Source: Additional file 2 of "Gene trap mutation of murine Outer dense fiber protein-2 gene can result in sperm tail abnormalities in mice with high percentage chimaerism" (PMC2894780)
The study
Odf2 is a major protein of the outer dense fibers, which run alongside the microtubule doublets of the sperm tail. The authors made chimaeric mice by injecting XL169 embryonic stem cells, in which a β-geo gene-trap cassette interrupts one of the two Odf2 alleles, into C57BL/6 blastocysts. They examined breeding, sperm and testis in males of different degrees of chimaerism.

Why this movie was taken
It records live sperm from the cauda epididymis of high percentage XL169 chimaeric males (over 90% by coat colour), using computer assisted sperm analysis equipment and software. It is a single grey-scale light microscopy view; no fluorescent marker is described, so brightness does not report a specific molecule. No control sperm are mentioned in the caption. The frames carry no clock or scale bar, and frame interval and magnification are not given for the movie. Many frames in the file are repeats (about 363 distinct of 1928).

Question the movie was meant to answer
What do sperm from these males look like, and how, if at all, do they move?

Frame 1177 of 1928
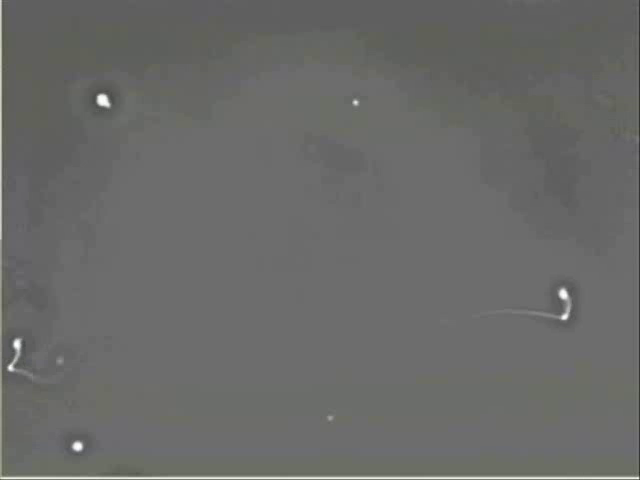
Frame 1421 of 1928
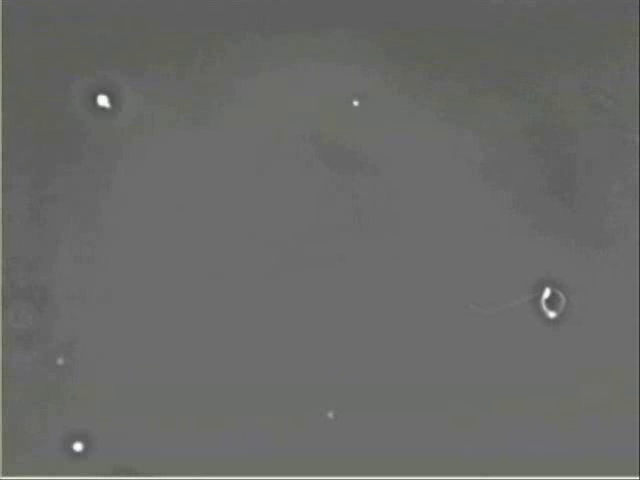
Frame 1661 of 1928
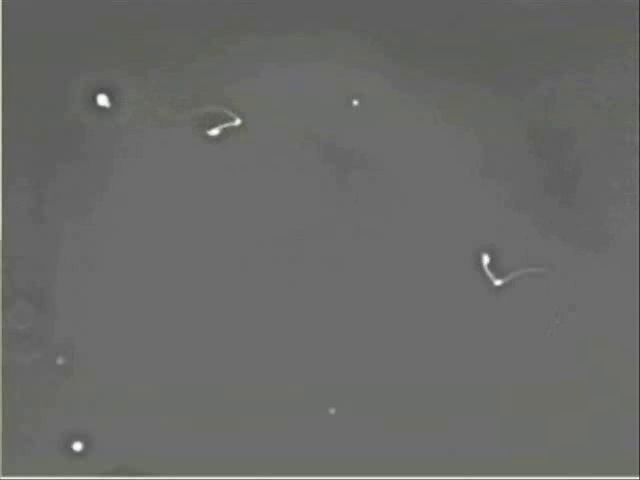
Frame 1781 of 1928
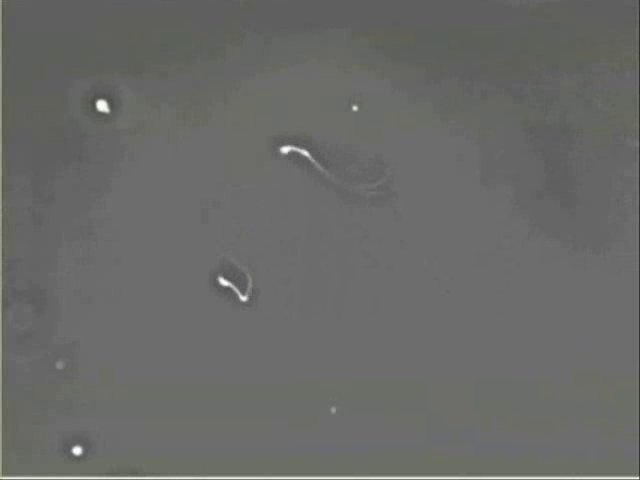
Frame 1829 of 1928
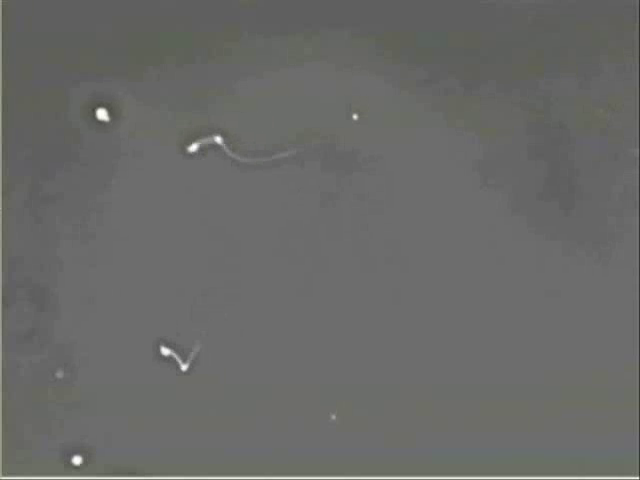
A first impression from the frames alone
A coil opens, re-forms as its mirror image, and is followed by departure on a reversed course. The loop has the thin tail on one side of the midpiece (1314-1479), then on the other (1533-1588). It opens by 1643, and the cell swims roughly back toward the side it came from, with a reversing beat (1661-1781). A passive kink or fixed osmotic coil would not be expected to do this. Two-sided deep bending could act as a stall-and-reorient manoeuvre. In other work, calcium-driven hyperactivation gives deep asymmetric bends and helps sperm detach. Hyperactivation is not shown here. Rolling by half a turn could also mirror the projected loop without any change in the active dynein side.

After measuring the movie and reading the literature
Stuck bent sperm probably rolls, then swims back
One bent-tailed mouse sperm that had stalled in a loop opened, closed again as its mirror image and swam back roughly the way it came; its head outline mirrored too, so it more likely rolled onto its other side than bent the opposite way, although the turn itself was too fast to see.

The movie follows cauda sperm from high percentage Odf2 gene-trap chimaeras. One flexible bent sperm swims to the right edge, stalls folded, forms a loop, and later swims back. The first reader asked whether the loop re-forms as its mirror image and whether this is two-sided deep bending.

The observation holds, for one event in one cell. The midpiece bows one way in all 24 images of the first coil and the other way in all 12 of the second; mirrored shapes match better in 9 of 9 pairings. Between them the tail is open and straight in one image. Static particles and a neighbouring sperm move continuously, which excludes a splice or long gap. The cell leaves about 155 degrees from its inbound heading.

The cause is less certain. The flip takes place within one image step, so a roll is not seen. The test available is the head: an in-plane bend should leave its outline unmirrored. Through hairpin, first coil and second coil the head-tip asymmetry follows the bow in 51 of 51 images. In the bent neighbour, which keeps one bow sign in 119 of 119 images, head asymmetry keeps its sign in 115 of 119 despite neck flexure both ways. In two of the three bow reversals an out-of-plane stage is visible: midpiece laid over tail at 1237-1261, and midpiece path length down to 11-13 px from 27-29 px at 1637-1649.

Results against this: after release, bow and head side agree in only 9 of 17 images, so this cell also bends its midpiece both ways without turning over; and head asymmetry is strongly tied to neck angle in the coil period (r = -0.90). The loop also opened, so it was not one rigid coil turning. I favour rolling at about 68%, with active two-sided bending at about 25%.

The source paper reports bent tails and abnormal motility and offers this movie, but its text as read and Figures 4, 8 and 9 show no coil reversal. The behaviour is of a known kind: mouse sperm that rarely roll circle on one cheek, a single roll abruptly changes the path, and release from transient attachment allows a roll and a new trajectory. Circling hairpin sperm are known in Ttc6 knockouts.

What is left is a probable new instance in one bent sperm. Its own genotype and fibre structure are unknown. Attachment, the trigger for release, and whether the roll set the course are untested.

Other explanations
1. Active in-plane bending to one side, then the other (first reader): about 25%. For: loop opens and recloses; after release the bow and head side disagree in 8 of 17 images, so two-sided midpiece bending does occur in this cell; head measure confounded by neck angle. Against: head side changes with the bow in all 23 coil-1 and all 12 coil-2 images; the control keeps its head sign in 115 of 119 despite neck flexure.

2. Calcium-driven hyperactivation or a purposeful stall-and-reorient manoeuvre, which could act through either mechanism: about 5%. No calcium signal, no clock, one event. PMC4354980 reports abrupt roll-linked course changes unaffected by blocking or engaging cAMP or calcium responses.

3. Splice, dropped frames or stage motion: about 2%; static particles and a neighbour move continuously.

4. Different cell: the cell is partly outside the frame around 981-1073, so only the inbound heading carries this risk; it is tracked in frame from about 1089 on.

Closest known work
Nearest, opened: PMC4354980, mouse sperm. Same: sparse spontaneous rolls switch which cheek is down and abruptly change the path; release from transient attachment allows a roll and a new trajectory; non-rolling sperm circle. Left as new: the same sequence, probably, in one bent-tailed sperm from an Odf2 gene-trap chimaera, with a closed loop re-forming in mirror image.

Others opened: PMC6023239, alternating rolls in 3D, no mutant coil in passages read. PMC10453820, Ttc6 knockout hairpin sperm that circle; no roll-linked escape in passages read. PMC5095606, hairpin or V-shaped knockout sperm, partly osmotic. PMC7444823, one-sided anti-hook stalling. PMC5362262, CatSper defect alters proximal flexibility and rolling.

Abstracts only: PMC5680276, PMC8249298, PMC8387022.

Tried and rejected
Rejected claim: that head asymmetry changes with the bow at every step. It does through the coils (51 of 51 images) but in only 9 of 17 after release, and 1681-1705 already ran against it (median -0.049). Bow sign was dropped as evidence for rolling.

Automatic tail angle failed (midpiece glare), so tail side was judged by eye. The first tracker threshold split head from bead; a first reference-particle search failed. Some lengths after release come from misplaced bead picks (for example 1829, 1885) and were not used. Images 1229-1305 mostly gave no usable bow value, so the first reversal is judged by eye. No real-unit speeds or beat rates: no clock or scale, repeated frames, every fourth file frame decoded.

